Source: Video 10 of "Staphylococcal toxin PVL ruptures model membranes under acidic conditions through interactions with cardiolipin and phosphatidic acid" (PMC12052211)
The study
The authors ask how PVL (Panton-Valentine leukocidin), a two-part pore-forming toxin, acts on macrophages, and what the toxin and organelle acidity contribute to infection. They use purified toxin, model membranes and infected cells.

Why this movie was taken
It is the vehicle (DMSO) control for a companion movie with Bafilomycin A1, which blocks lysosome acidification. Cells are macrophages differentiated from the human THP-1 line, infected with wild-type S. aureus (USA300) expressing a red fluorescent protein (RFP in the caption, DsRed in the methods). Red: bacteria. Blue: Draq7, a DNA dye that enters cells with a ruptured plasma membrane (dead cells). Grey: bright field. By the methods, bacteria were added for 30 min (10 per cell), then lysostaphin for 40 min to kill those outside, before imaging. Widefield, 10x objective; single panel, no scale bar. Printed clock 00:00 to 15:30, apparently hours:minutes; the frame count suggests 30 min steps, as in the methods, though the caption says 15 min.

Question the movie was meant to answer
Without the inhibitor, how do the red bacterial signal and Draq7 staining of macrophages change over time, and where is the red signal?

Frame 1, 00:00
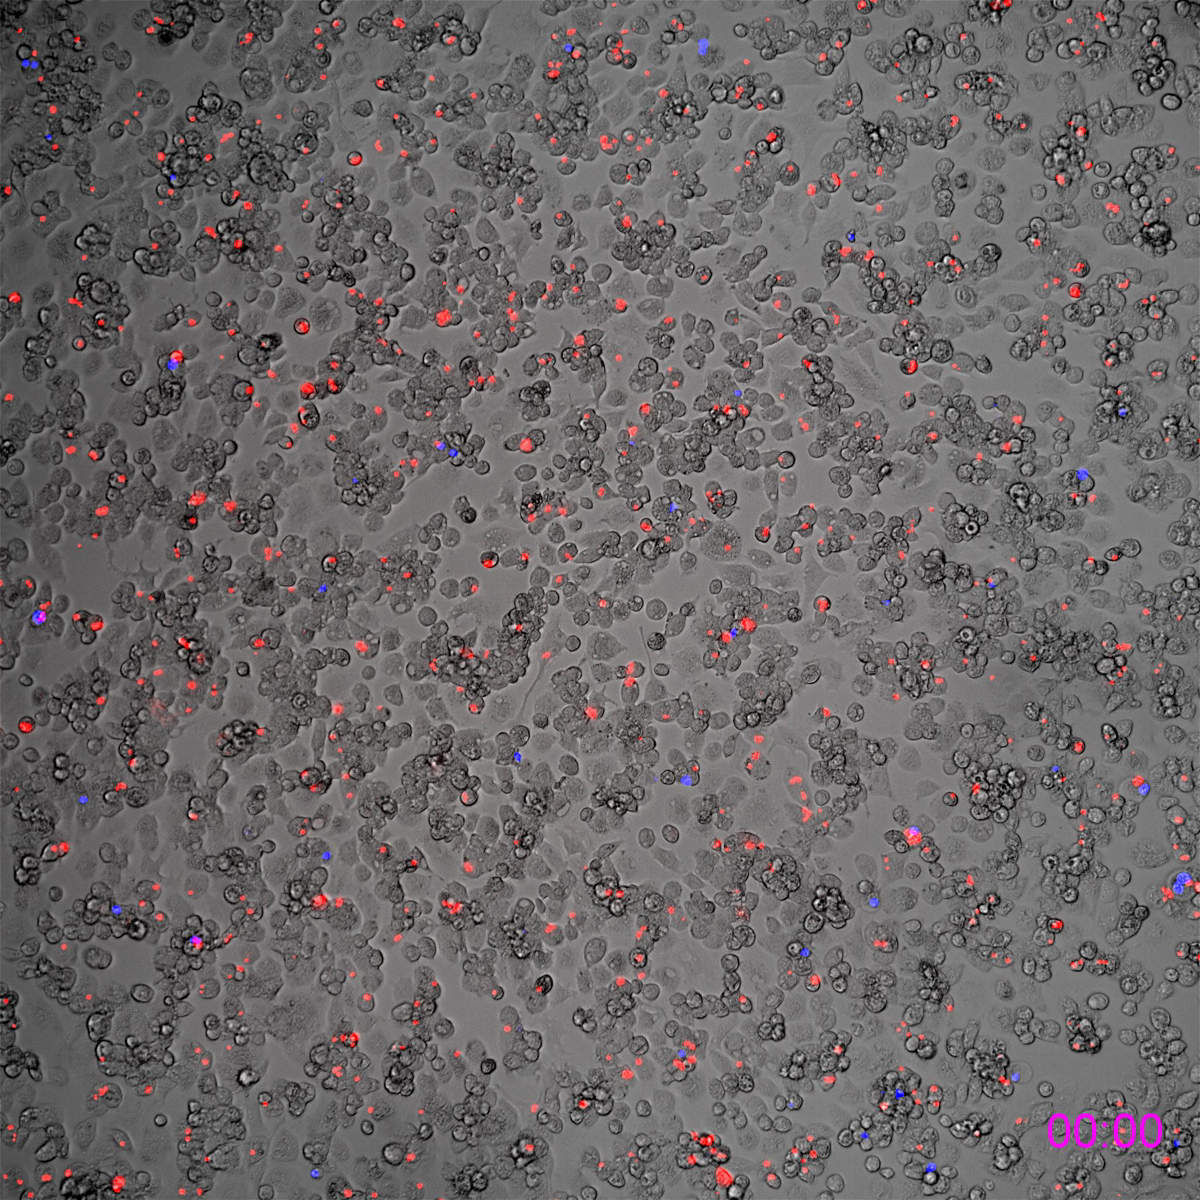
THP-1 macrophages have taken up USA300 and now confine it, most likely in phagosomes. Normally such compartments fuse with lysosomes and a V-ATPase pumps in protons, lowering the pH so that hydrolases can work. From other work, S. aureus can survive and even multiply in this acidic compartment, then kill its host from within. PVL is one candidate weapon: its two subunits, LukS and LukF, assemble into a membrane pore. With only DMSO present, acidification should proceed, so this movie sets the baseline for the Bafilomycin companion.

At the start the infection is patchy and the population largely intact. Macrophages are a mix of flat, spread cells and rounder cells in clumps, and many carry no visible bacteria. The bacterial RFP forms compact spots within or against individual cell outlines, with a few cells heavily loaded, as expected after phagocytosis and lysostaphin. At this magnification, though, I cannot separate phagosomal from cytosolic or surface-bound bacteria, and RFP alone does not prove they are alive. Draq7 marks only a few dozen nuclei among a great many cells. Some of these lie beside RFP and others do not, so this early death probably includes background loss from handling as well as infection.

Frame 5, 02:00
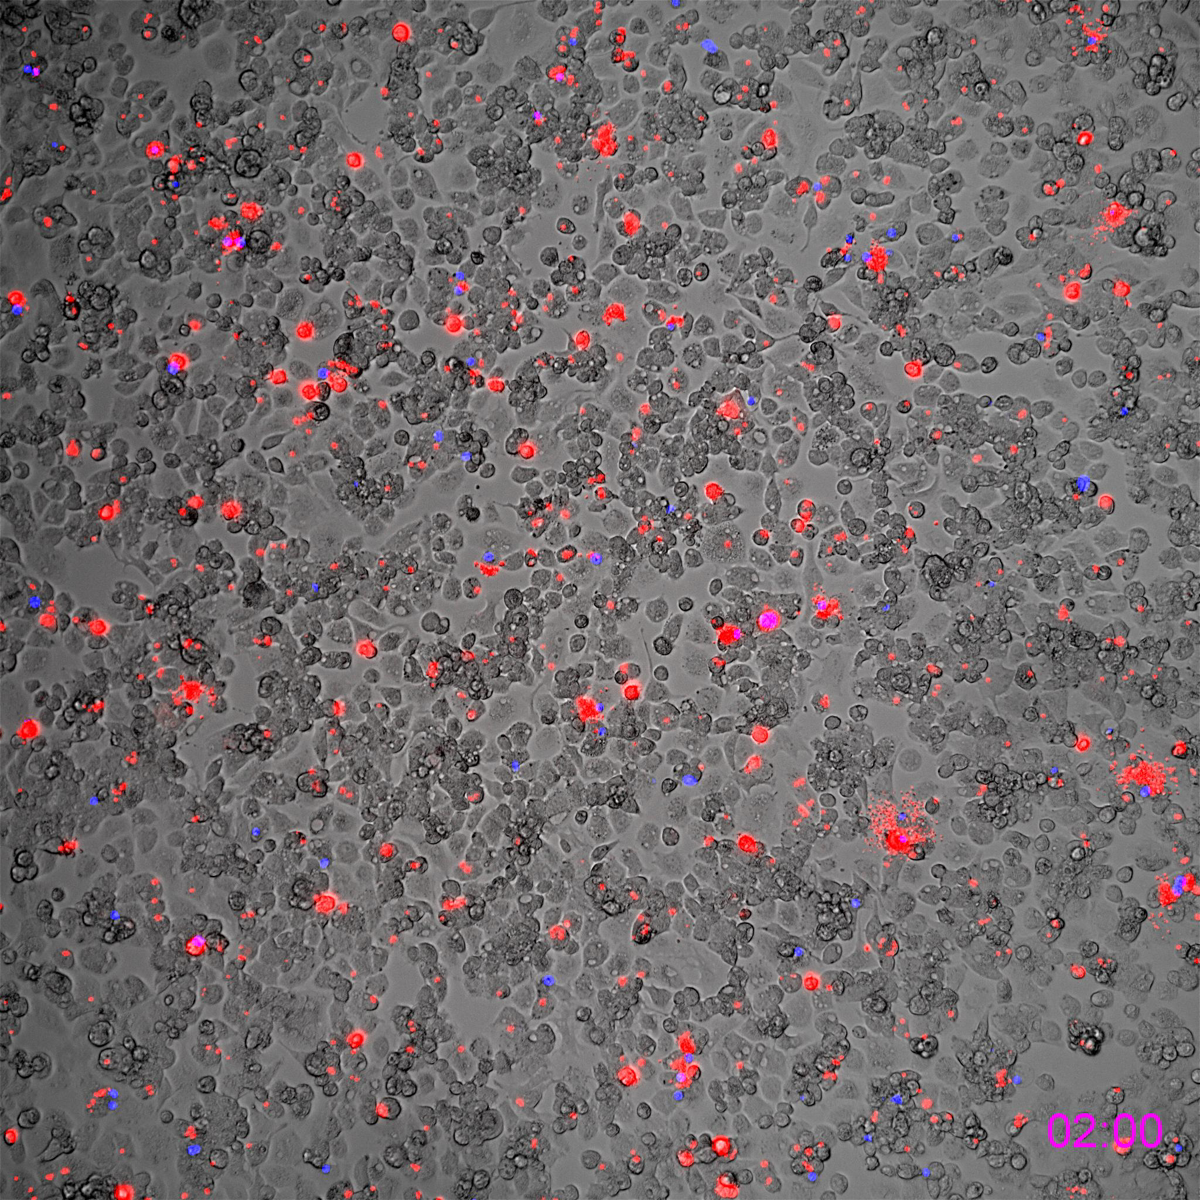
A subset of macrophages is losing control of its bacteria: USA300 is probably multiplying inside, since RFP grows from compact spots until it fills whole rounded cells within two hours. Brighter reporter expression could add to this, but not explain the enlarged area. Other infected cells keep only small spots, so host control or bacterial growth varies from cell to cell.

Some hosts now rupture. In one heavily loaded cell, RFP stays compact until 01:00; by 01:30 its nucleus has taken up Draq7 and the RFP has become irregular. Other equally full cells still exclude Draq7, so a large load precedes membrane failure and does not cause it at once. PVL could be involved, but nothing here identifies the lytic factor.

Several cells already Draq7-positive at the start are now surrounded by clouds of RFP grains, most likely bacteria growing out of the corpse. Some early deaths were therefore infected hosts carrying live bacteria. Most macrophages remain Draq7-negative.

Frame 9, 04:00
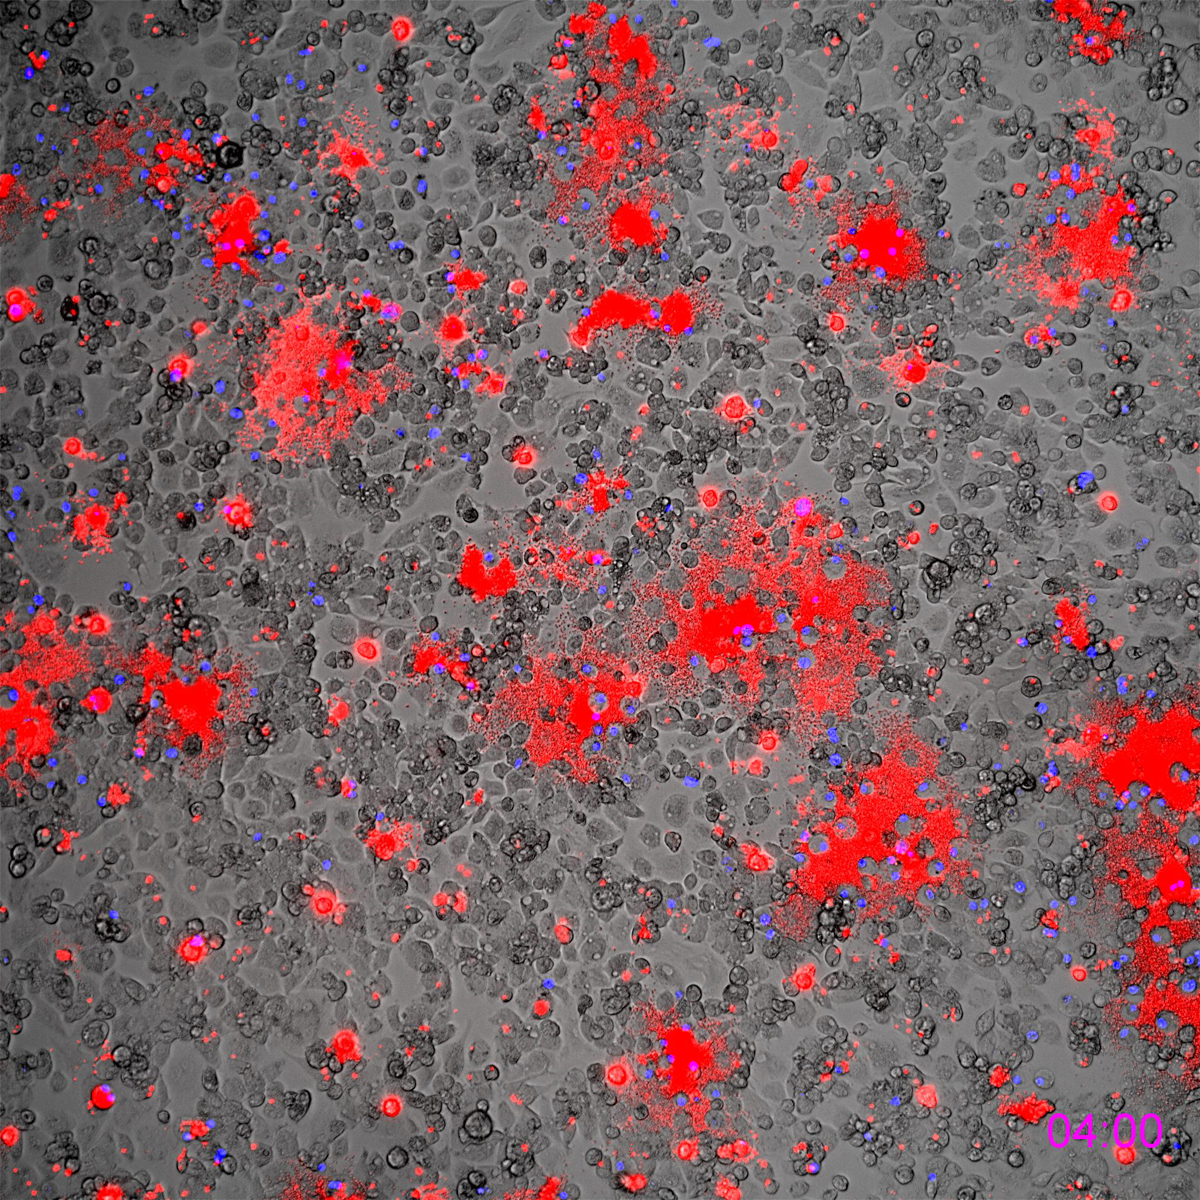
USA300 has moved from growth inside scattered hosts to rapid growth outside them. The RFP clouds around ruptured macrophages expand every half hour, and the RFP-covered share of the field rises from about 3.5% at 02:00 to 16% at 04:00, doubling roughly every 55 minutes. This supports the earlier reading of live bacteria growing out of corpses. Bacteria fill the gaps between macrophages and leave many cell bodies as RFP-poor islands, so most of the new signal is probably extracellular. Total RFP therefore no longer reports growth in acidic phagosomes.

Death now widens, with Draq7-positive nuclei rising from about 80 to over 300. In the colony followed most clearly, bacteria surround macrophages by 02:30–03:00, the cells become pale discs, and most nuclei there take up Draq7 later, especially by 04:00. New deaths are modestly concentrated at colony edges, which suggests secreted lytic factors; PVL is a candidate, alongside other toxins. About half of the newly stained nuclei have no RFP close by, but about a quarter lie well away from any colony, so diffusion from colonies is not the only possible cause. About twenty heavily loaded, rounded hosts still exclude Draq7, as do most macrophages far from colonies.

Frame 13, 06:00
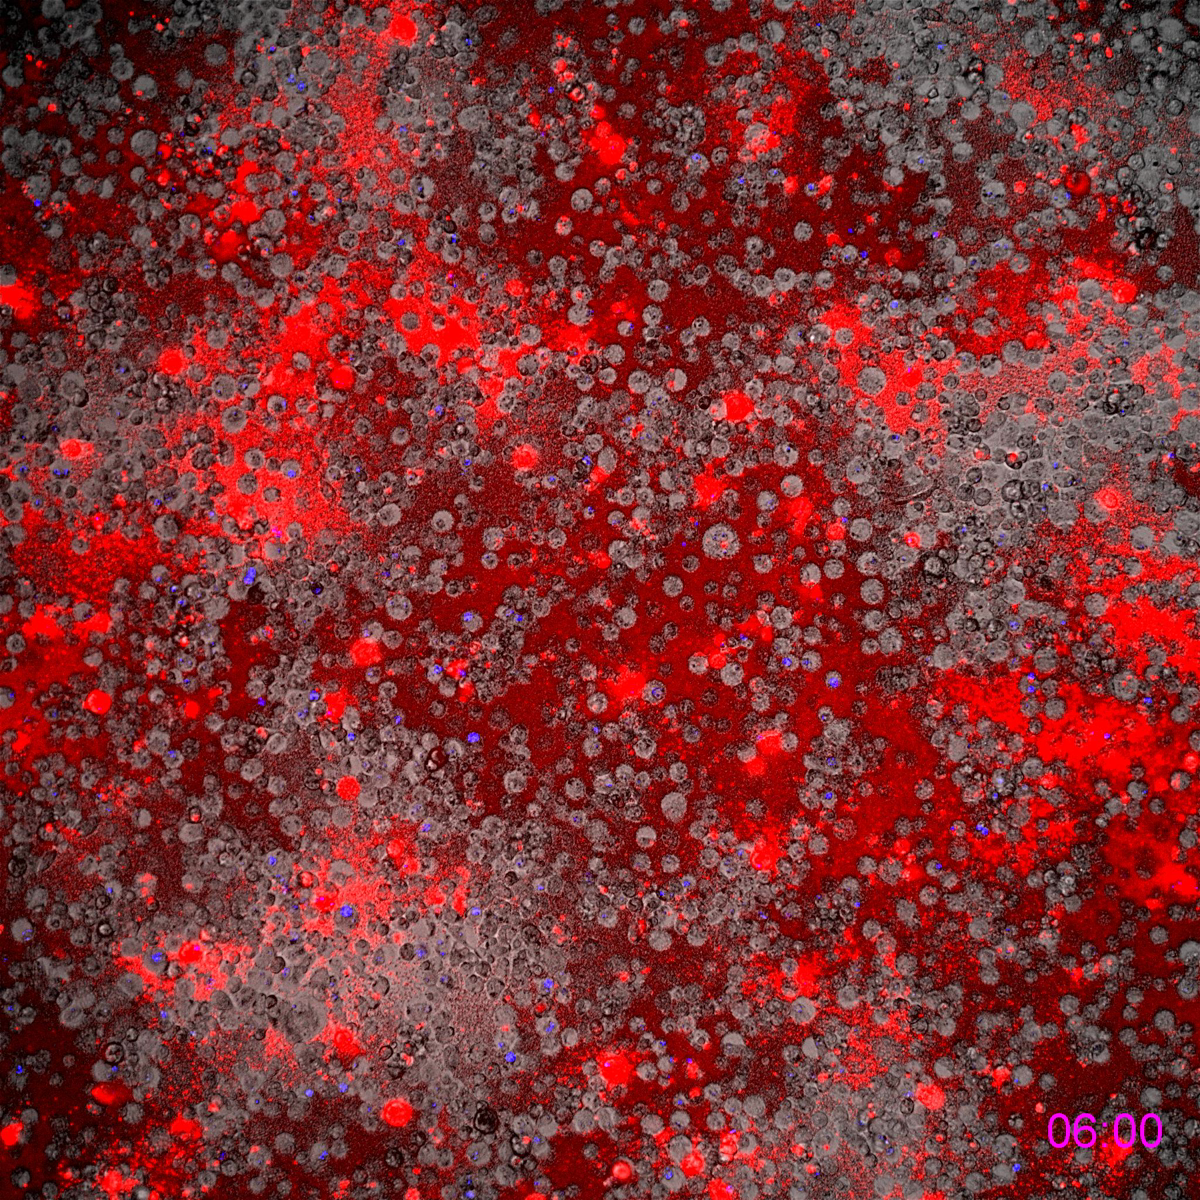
USA300 now overruns the culture, its RFP spreading from about 16% to 50% of the field as microcolonies merge through the gaps; a few regions remain sparser. RFP looks dimmer in the oldest lawns, which need not mean fewer bacteria: thick growth darkens the bright field, explaining part of the drop, and focus or display scaling may add to it.

Macrophage death first peaks across the whole culture. Draq7-stained nuclei rise from about 320 to 550 at 04:30, and the new ones are no longer concentrated near colonies, so lytic factors may now act everywhere. Flat, spread cells still occupy gaps at 04:30; by 06:00 most are pale, swollen, grainy discs, although patches of crowded, less swollen macrophages remain. This resembles lytic swelling, plausibly from toxins including PVL, with nutrient loss and acidified medium as other stresses.

Draq7 then fades. The count holds to 05:00 as new nuclei stain and older ones dim, then halves by 05:30; only about a third of nuclei stained at 04:30 are detectable an hour later. Fading is as strong away from lawns as inside them, so cover by bacteria is not the main cause. In the study's movie of purified PVL without bacteria, stained nuclei persist, so diffusible staphylococcal nuclease is plausible; DNA leakage, dye depletion or display scaling also fit. Draq7 now undercounts death. A few loaded hosts persist as compact, bright RFP bodies.

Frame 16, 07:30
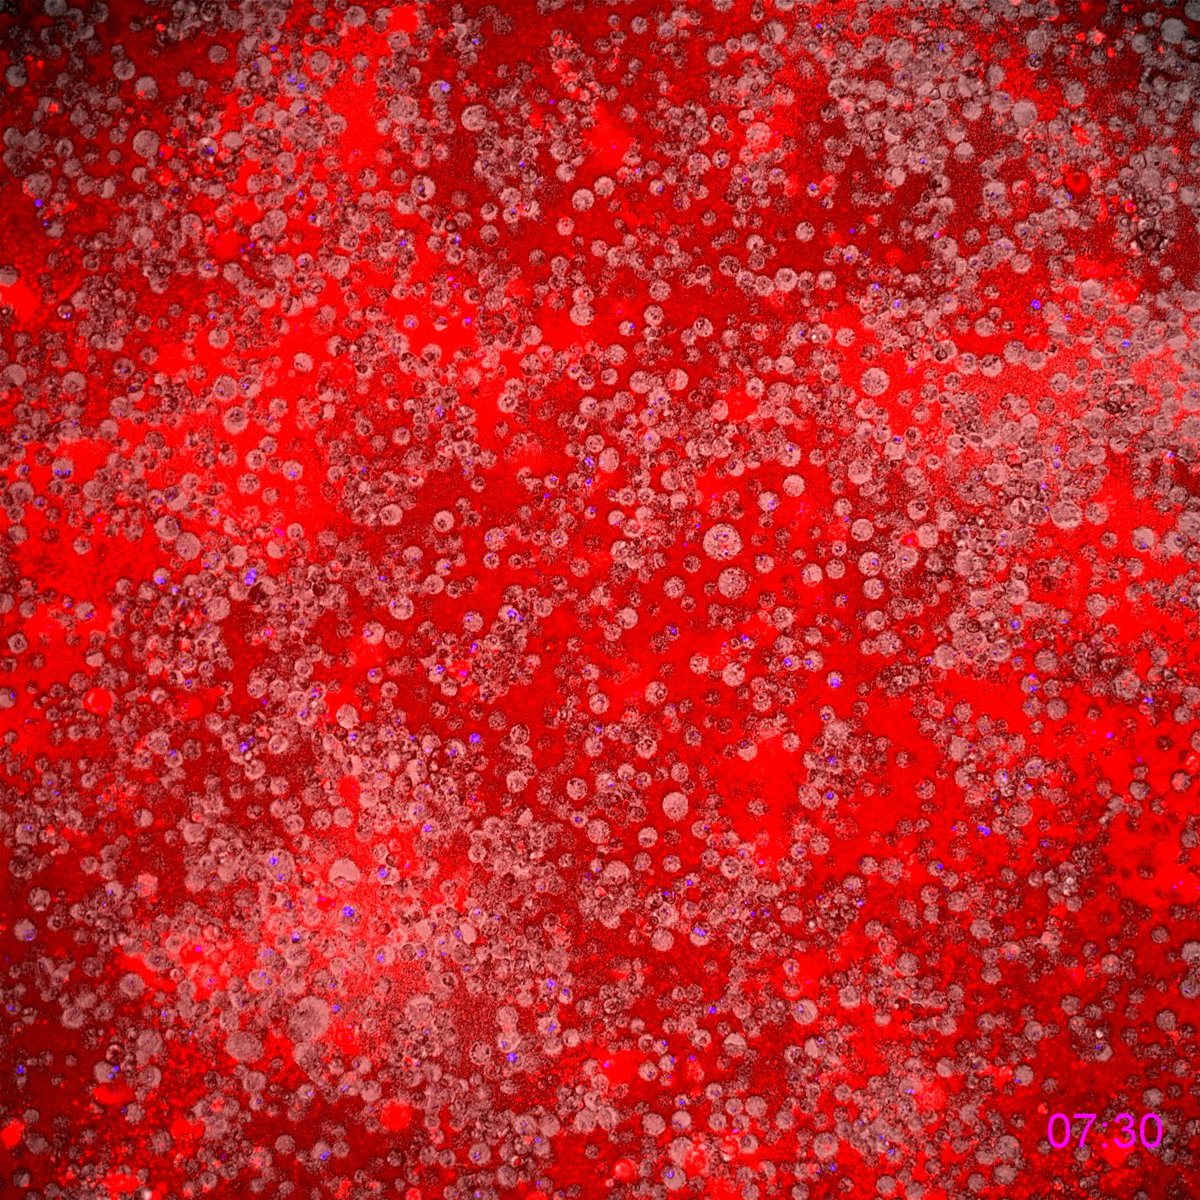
USA300 completes its takeover by filling the last sparse patches: bacterial grains spread among the macrophages there by 06:30–07:00, and RFP now surrounds nearly every cell. Lawns already covering the gaps at 06:00 also brighten, most sharply between 07:00 and 07:30. The bright field in the gaps darkens over the same period, which supports thickening growth, but DsRed-type proteins mature slowly, so fluorescence may also be catching up as division slows. Draq7 specks brighten by about a fifth in that same last step, so part of the jump may be an optical or display change shared by both signals. RFP intensity is therefore a poor measure of bacterial number here.

The last macrophages come to rest. In the remaining patches of crowded, less swollen cells, smooth outlines give way to separate, grainy discs as bacteria invade, probably through toxin-driven swelling and lysis. Cells there still change between frames at 06:30, but by 07:00–07:30 hardly any outline shifts anywhere, as expected of a population that has died. Yet Draq7 shows no matching wave of whole nuclei and stays in sparse, small spots, strengthening the view that it undercounts death.

Older discs hardly move and remain RFP-poor, so the lawn is still mainly extracellular. Many formerly conspicuous loaded hosts no longer stand out; bright surroundings may mask them, so their rupture cannot be assumed.

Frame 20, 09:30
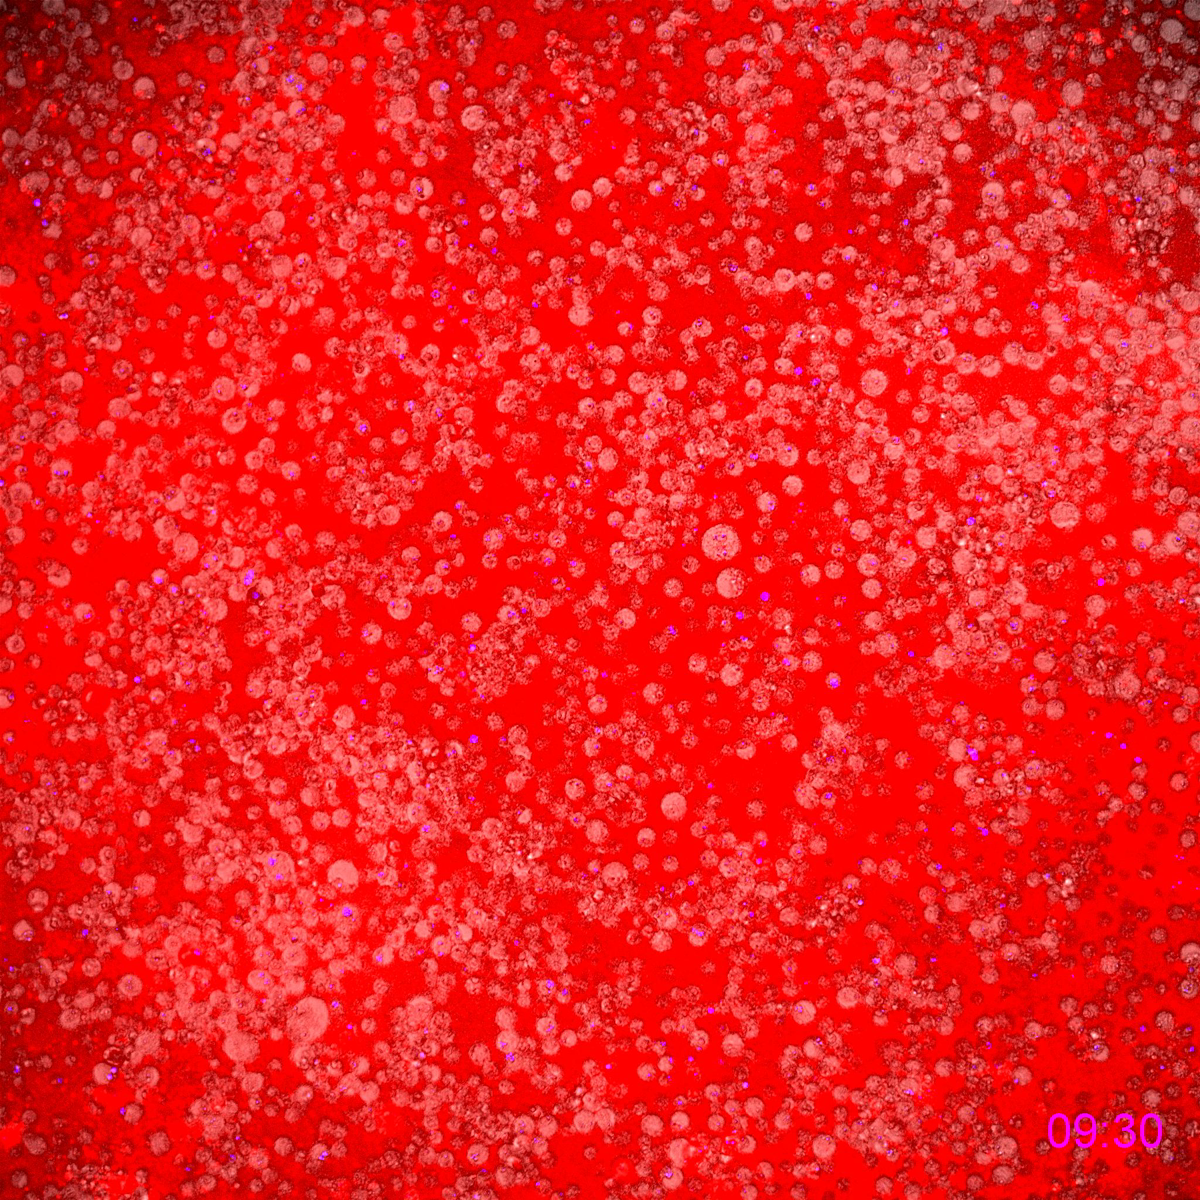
USA300 has little open space left to invade, so this is a lawn maturing in place. RFP rises in the dim stretches between brighter patches, mainly from 07:30 to 08:30, until much of the gap area nears saturation; it changes little after 09:00. The gaps keep darkening in bright field throughout, which supports a lawn that is still slowly thickening, though DsRed maturing in slowly dividing, crowded cells would add to the RFP rise. RFP saturation now hides both further growth and any plateau, so I cannot date entry into stationary phase. The darker corners probably reflect uneven illumination.

The macrophages are mostly inert remains: the same swollen, grainy discs hold their positions, with no visible crawling or respreading. RFP now tints many discs too, but widefield light from bacteria above or below them could explain this, so it is not evidence of renewed intracellular growth. The last compact loaded hosts are lost in the glare.

Draq7 stays in sparse specks. Most of those already present brighten together at 08:30, in step with RFP, so the larger number detected then is probably a shared optical or display change rather than a new wave of nuclear staining. This is consistent with most lysis having happened earlier.

